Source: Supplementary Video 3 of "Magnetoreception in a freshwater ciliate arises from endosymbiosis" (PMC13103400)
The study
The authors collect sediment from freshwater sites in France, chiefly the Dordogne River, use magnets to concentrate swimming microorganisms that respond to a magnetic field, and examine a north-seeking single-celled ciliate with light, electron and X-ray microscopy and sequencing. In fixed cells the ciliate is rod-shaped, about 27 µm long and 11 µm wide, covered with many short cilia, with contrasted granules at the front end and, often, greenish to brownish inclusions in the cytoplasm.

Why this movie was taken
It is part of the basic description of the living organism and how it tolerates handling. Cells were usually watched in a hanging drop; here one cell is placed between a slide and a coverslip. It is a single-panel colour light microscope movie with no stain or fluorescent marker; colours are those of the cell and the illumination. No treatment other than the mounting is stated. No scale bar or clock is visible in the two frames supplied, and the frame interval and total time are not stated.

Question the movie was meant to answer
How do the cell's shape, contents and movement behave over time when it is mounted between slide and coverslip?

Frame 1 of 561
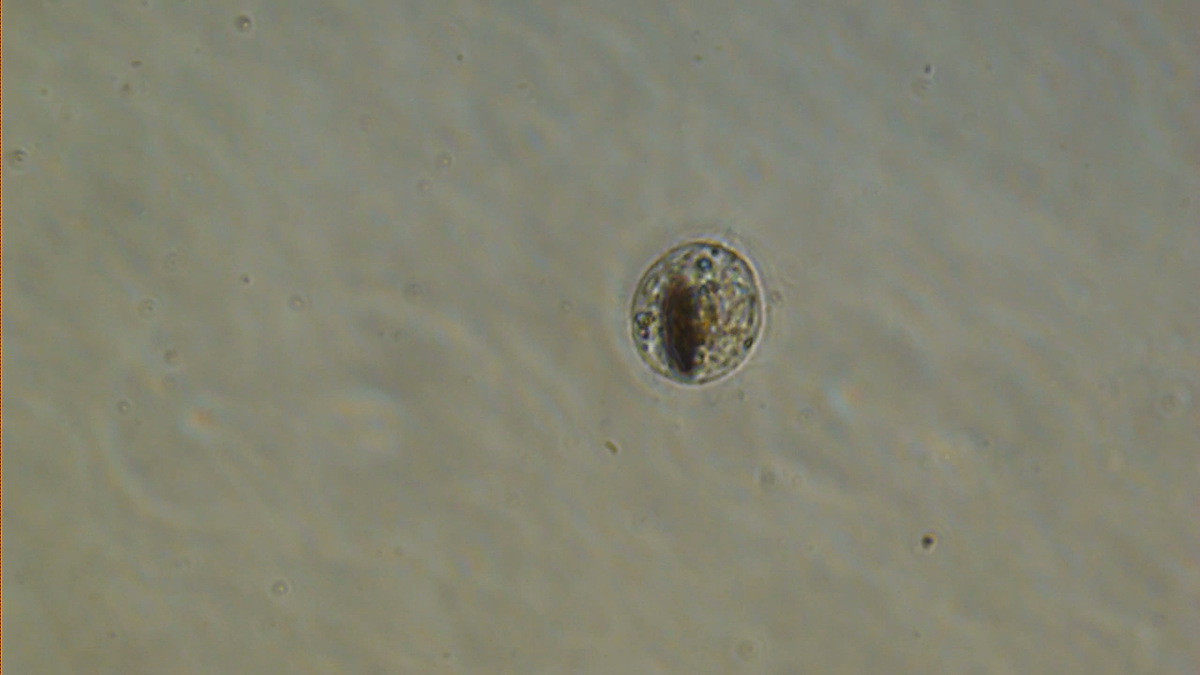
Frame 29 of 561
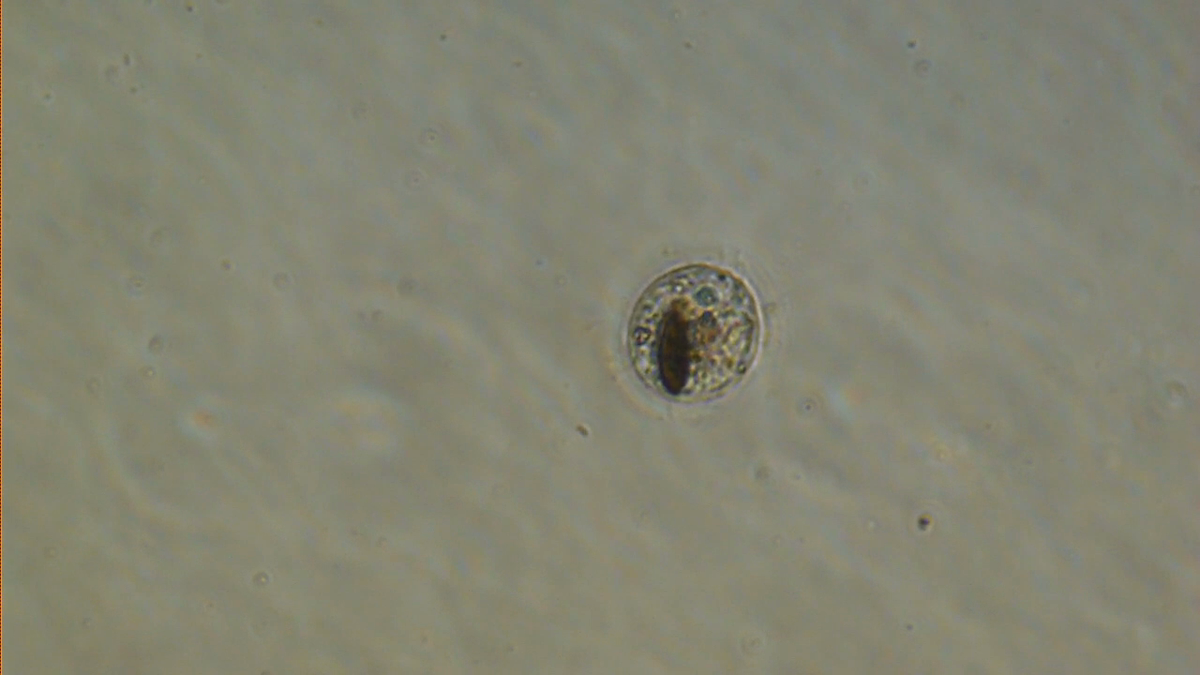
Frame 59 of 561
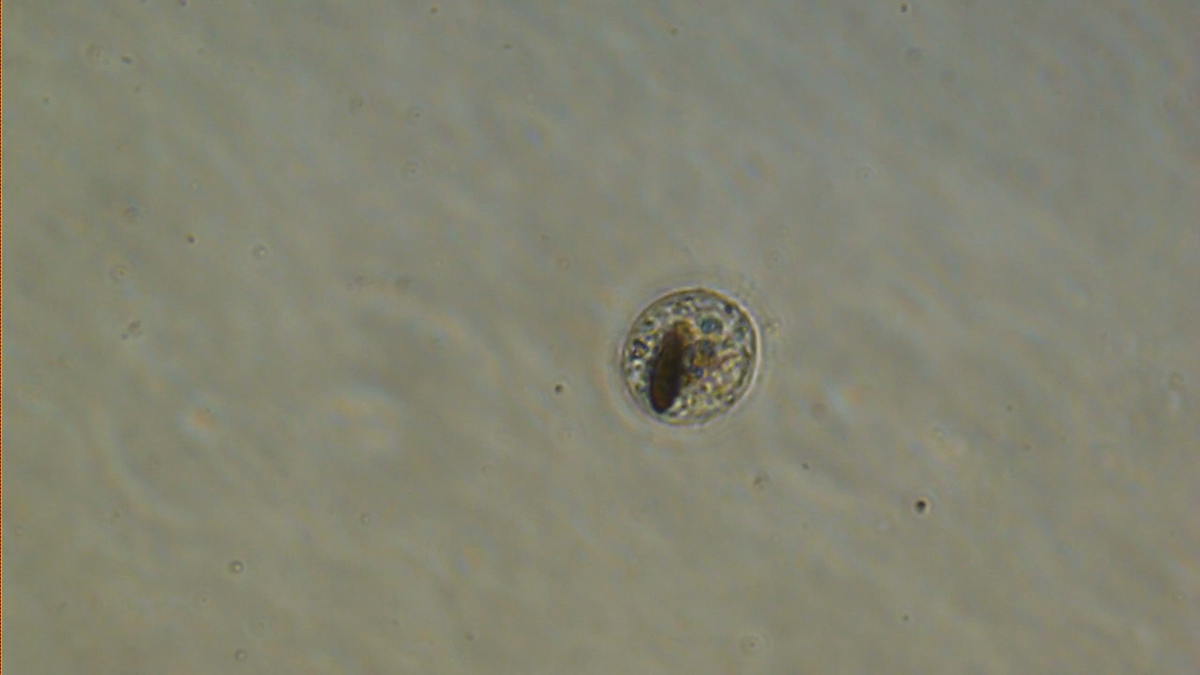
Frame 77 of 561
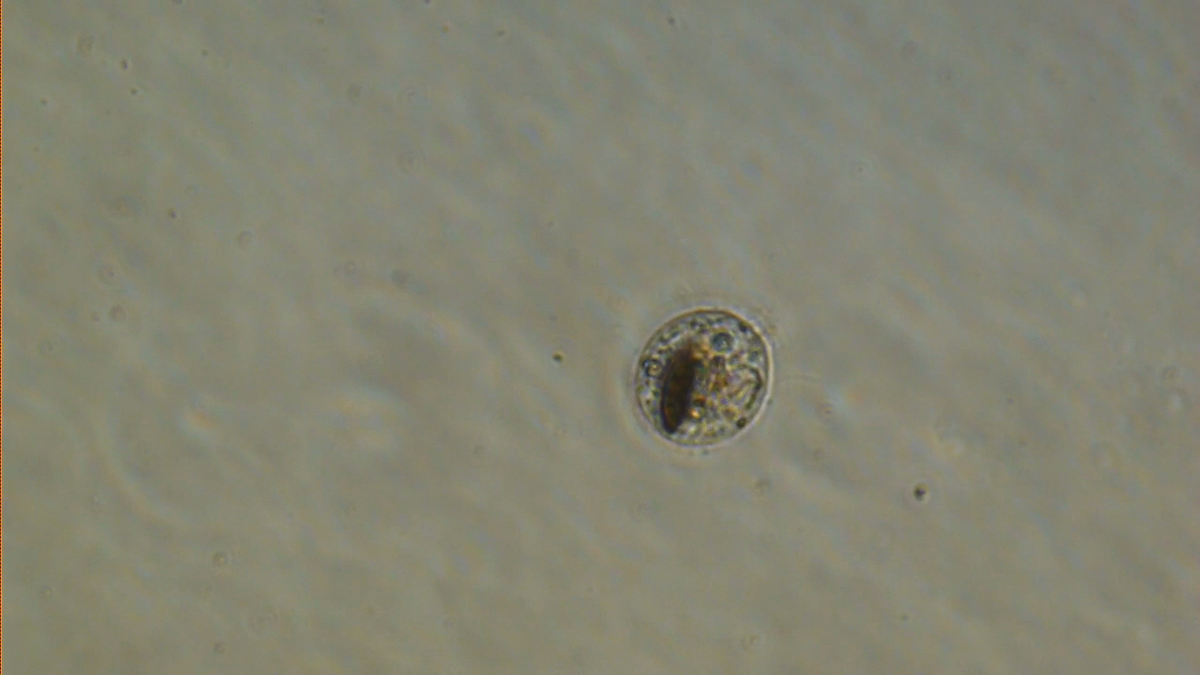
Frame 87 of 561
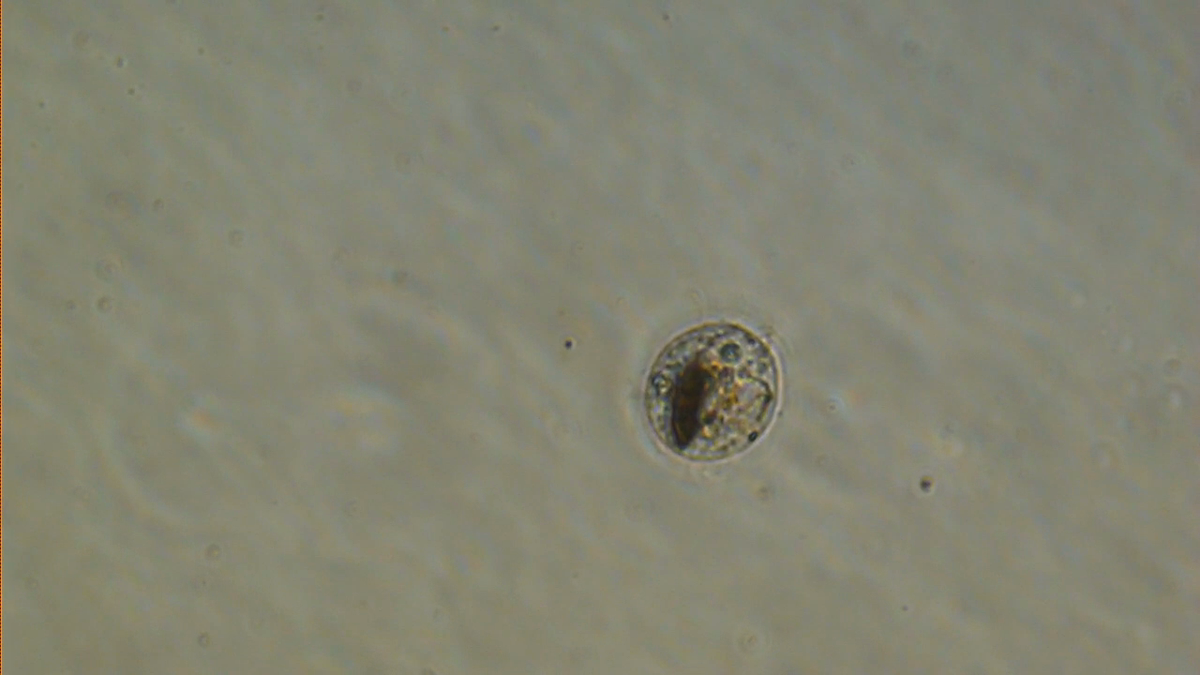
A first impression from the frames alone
The cell creeps along a nearly fixed line while its body rocks by up to twenty degrees. Seen: the cell advances a little over one diameter against the current, in roughly one direction, while spindle, vesicle and outline rock together one way, back, and again. Established: a cell driven by cilia fixed to its own surface normally changes heading when its body turns, whereas a body pulled from outside keeps its direction in the laboratory frame. Inference: weak ciliary drive becomes less certain and a steady outside pull (field gradient on the magnetic material, settling on a tilted mount) more plausible. It could also be helical swimming seen from the side, since the cell probably rolls.

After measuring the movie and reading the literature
A rounding ciliate wobbles, rolls, then stops advancing
One rounded, failing ciliate moved about one body length against a slow water drift while rocking and rolling, then lost its advance over about 30-45 frames; weakening ciliary swimming is the likeliest cause but was not tested, and unlike in free-swimming cells its heading did not follow the visible tilt of its body.

This report concerns one cell in one movie. No run with the field cancelled, the mount levelled or the cilia immobilised exists here, so what drives the motion is untested.

What is seen: a ciliate that has already rounded travels about one diameter down the image (154 px for a 149 px cell) while most specks drift upward. Its path is only 6-8% longer than a straight line, and its dark spindle rocks between -18 and +15 degrees. It also rolls partly, the spindle passing from near the left side to the centre. So the reader's main description holds.

Two details do not. No specks resting on the glass were found in this interval; the only clear one is usable from about frame 242. And the heading is not fixed: the cell veers right around frame 75 and left around frame 149.

Does heading follow the body? In free swimmers of the same study it does: 33 of 35 tracks in Supplementary Video 4 head within 20 degrees of the long axis, and in 13 turning tracks the median correlation is +0.79, none below -0.5. Here it is -0.62, not significant over so few cycles (p=0.13-0.16). This control counts against simple ciliary steering and in favour of the reader's point that body tilt does not set the direction. But the cell is nearly round and the spindle is probably an ingested object (Fig. 2), so its tilt need not mark the swimming axis.

The advance fades over about 30-45 frames, from about 1 px per frame to zero near frame 178, while nearby specks keep drifting. Activity just outside the outline falls with it, but that measure is contaminated by cell motion. After stopping, the cell still lags the drift by about 0.6-0.7 px per frame, so it may be partly held; later it is fixed with the stuck rod. A pulled cell that became caught would also stop.

I therefore favour weakening ciliary swimming of a rolling, rounded cell, perhaps along the glass, at about 65%, with an outside pull at about 12% and magnetic guidance of the mean direction possible in addition. The second slide-mounted movie, Supplementary Video 6, shows neither creep nor rocking (0 of 1).

The source paper reports helical motion and rounding under a coverslip, but no analysis of this track was found. Helical rolling in Tetrahymena and slow sliding on glass in Paramecium are the nearest known motions. What remains is a single case of a known kind.

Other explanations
1. Steady outside pull (magnetic gradient, or settling on a tilted mount) with weak cilia: about 12%. For: steady net direction; heading does not follow body tilt as in free swimmers. Against: lateral swings, roll, and an advance that fades while the drift goes on, which needs the pull to end or the cell to be held. It may have been held: it lagged the drift after frame 178 and was fixed with the stuck rod from about frame 242-257. Not excluded.
2. Wall sliding, with cilia stalled against the glass: about 40% as a contributing mechanism, not exclusive of the main one. For: confinement and later attachment. Against: depth unknown.
3. Magnetic torque holding the mean direction while cilia propel: about 20% as a contributing factor; untestable, no field stated.
4. Stage movement or video artefact: under 5%. Cell and most specks move oppositely until about frame 175; common jumps come only after about frame 220. Against dismissing it fully: right-hand specks share part of the cell's vx (r=0.57).
5. Shear between water layers: about 5%. Specks do differ in speed by depth or place; one near speck (C) moved with the cell for a while (vy +0.93, frames 51-65, a check, possibly a linking error).

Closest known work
Nearest opened: PMC13103400 (source; passages): same organism, helical motion, rounding and explosion under a coverslip; no analysis of this track. PMC8531007 (passages opened): Tetrahymena follows right-handed helices with right-handed body rolling, with sinusoidal lateral oscillation in projection; healthy cells in free space. PMC6284593 (passages opened): Paramecium slides on glass at 81.9 against 948.9 um/s in bulk, inferred to follow from cilia stalling at the wall; healthy, unrounded cells. PMC8187229 (abstract only): simulated spherical multi-ciliated swimmers follow helical paths while spinning. PMC4786038 (abstract only): deformable ciliate model. Left as new: only that one rounding magnetotactic ciliate still advances about one diameter while rolling, with heading not coupled positively to spindle tilt. That is a single case of a known kind of motion.

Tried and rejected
Stuck specks as reference in frames 1-175: none found. Median of all moving tracks as flow: biased low by fixed-pattern detections, replaced by tracks of at least 40 points and mean speed above 0.4 px/frame. Annulus activity with a median background: contaminated by the ghost of the cell, redone on raw differences. Negative heading-angle correlation as evidence of helical phase: dropped, p=0.13-0.16 and free swimmers have the opposite sign. 'Abrupt stop' and 'joins the drift': dropped after finer timing and residual slip. Stage motion as cause of lateral swings: left and right speck regions correlate only 0.16 in vx, but right-hand specks correlate 0.57 with the cell. Limits of the control: tracking used half-size frames, the first 160 frames and elongated objects only, so it favours well-aligned cells. Checks gave no usable numbers (two errors, one empty output).

